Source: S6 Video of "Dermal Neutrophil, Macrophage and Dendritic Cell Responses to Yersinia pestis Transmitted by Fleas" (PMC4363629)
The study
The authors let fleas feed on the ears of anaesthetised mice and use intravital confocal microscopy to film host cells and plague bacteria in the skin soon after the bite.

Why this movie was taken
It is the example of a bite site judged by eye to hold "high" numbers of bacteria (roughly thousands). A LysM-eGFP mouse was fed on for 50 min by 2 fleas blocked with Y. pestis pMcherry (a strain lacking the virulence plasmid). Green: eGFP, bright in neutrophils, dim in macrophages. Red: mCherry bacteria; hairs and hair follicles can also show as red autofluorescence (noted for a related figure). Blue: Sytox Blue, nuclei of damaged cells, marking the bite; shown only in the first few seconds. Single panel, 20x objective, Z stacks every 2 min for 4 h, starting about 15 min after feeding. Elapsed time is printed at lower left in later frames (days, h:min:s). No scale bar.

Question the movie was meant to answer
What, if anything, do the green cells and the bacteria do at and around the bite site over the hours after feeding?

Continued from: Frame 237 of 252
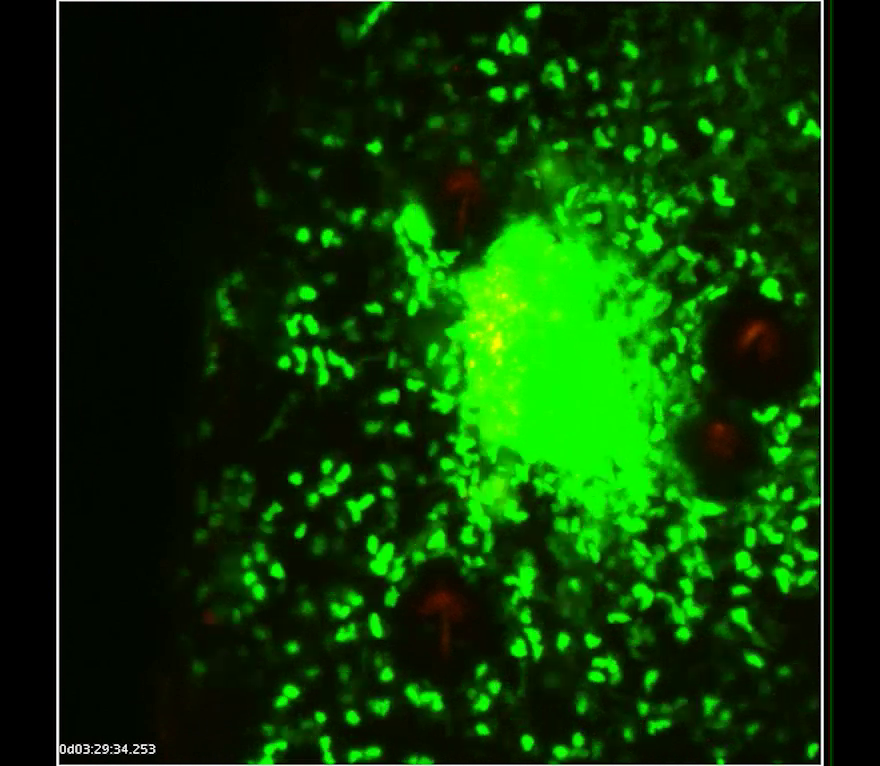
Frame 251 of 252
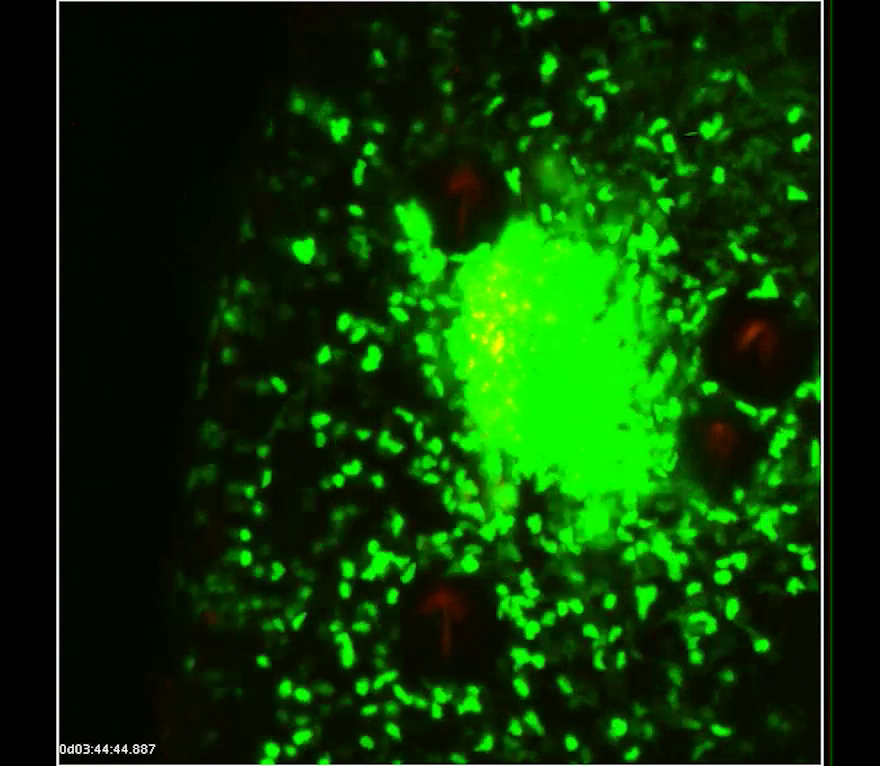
The neutrophil swarm has reached a dynamic steady state: its main mass barely changes between about 210 and 225 minutes while its margin keeps remodelling. The gap beside the core stays closed. Below, neutrophils partly refill the sparse zone by 215 to 219 minutes and press around the lower mCherry, then loosen again. A small lobe at the swarm's lower edge forms, blurs and re-forms. Single cells around it take new positions at every time point, so exchange at the edge probably sustains the mass, though its saturated interior hides individual cells.

The bright mCherry spots broadly keep their arrangement, the spot that had moved into the swarm stays there, and faint mCherry shows through or beside the neutrophils at the lower end, so their cover there is incomplete. The deposit has lost about half its mCherry signal since the clock began, but follicle autofluorescence has fallen by about as much, so bleaching or depth can account for most of that loss without clearance.

Overall, neutrophils converge strongly on this bite site and stay for nearly four hours, while most bacteria remain near where they were deposited and only a few spots are displaced. Whether they are ingested, killed or merely surrounded cannot be resolved here. The dimmer, probable macrophages show no comparable convergence.

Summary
Flea mouthparts injured the dermis and left a deposit of *Y. pestis*. Damage and microbial signals probably drew neutrophils from blood, and early arrivals probably relayed attractants to later ones. In the opening still, bright LysM-eGFP cells already overlap the deposit and crowd beside it, where Sytox Blue also marks some damaged nuclei. Over the first 15 minutes of the clock, more massed beside the bacteria. By 30 minutes they formed several separate swarms, including one at the deposit's upper end. Small foci formed and dissolved, some within about ten minutes, while the two largest swarms largely joined by about 73 minutes. The merged swarm closed around the deposit by 136 minutes, reopened and refilled more than once, then filled the gap by about 194 to 197 and changed little from 210 to 225. Cells kept rearranging at its margin, suggesting turnover around a lasting source. The lower end of the deposit faded by 30 minutes. The core stayed in place but broke into separate spots, and one bright spot moved into the swarm between about 121 and 136 minutes.

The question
The movie answers this partly. It shows clearly that bright eGFP cells, most likely neutrophils, move, gather at and around the deposit and remain for nearly four hours (frames 79, 131, 173 and 251). Most bacteria stay near where they were deposited, with no bulk spread, but at least one mCherry spot shifts about one neutrophil length into the swarm (frames 157 to 173) and stays there, and smaller specks scatter near the core. A neutrophil probably carried it, though pushing by crowded cells is possible. The whole deposit loses about half its signal, matched by fading follicle autofluorescence, so this is not evidence of clearance. The lower end fades faster than that by 30 minutes, so local loss, uptake or a depth change is possible. Overlap in a Z stack cannot show ingestion, and persistent mCherry cannot show viability. Dim cells, probably macrophages, show no obvious convergence, though bright neutrophils could hide them. This movie alone cannot separate responses to bacteria from responses to injury. In companion movies, an uninfected bite gathers a small lasting neutrophil cluster, and blocked-flea bites without transmission can build a dense swarm, so visible bacteria are not required.

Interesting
First, the largest swarm grows beside the deposit, where little mCherry is visible (frames 79 and 131). Damaged nuclei at that place in frame 1, and swarming at a blocked-flea bite without transmission, make probing injury a plausible cause, but sparse bacteria may be hidden there. I am confident of the offset, not its cause. Continuous damage labelling and sectioning afterwards would test it.

Second, small swarms dissolve while large ones merge, and a later crowd builds against the main mass, nearer to it than the knot that failed after about 50 minutes. Competing attractant fields and receptor desensitisation could explain this; in mouse tissue, neutrophils limit swarming by GRK2-controlled desensitisation to LTB4 and CXCL2, and can leave one cluster for another (PMC9038224). The pattern is clear; the mechanism here is a guess. Tracking cells with LTB4 receptor or GRK2 disrupted in neutrophils would test it.

Third, a bright mCherry spot leaves the core's edge and lodges inside the swarm, while its neighbours stay still (frames 157 to 173). Neutrophils may be dividing up the deposit and moving small loads short distances. I am confident that the spot moved, but not that it was inside a cell. Faster, higher-magnification stacks with a label that separates ingested from extracellular bacteria would test it.

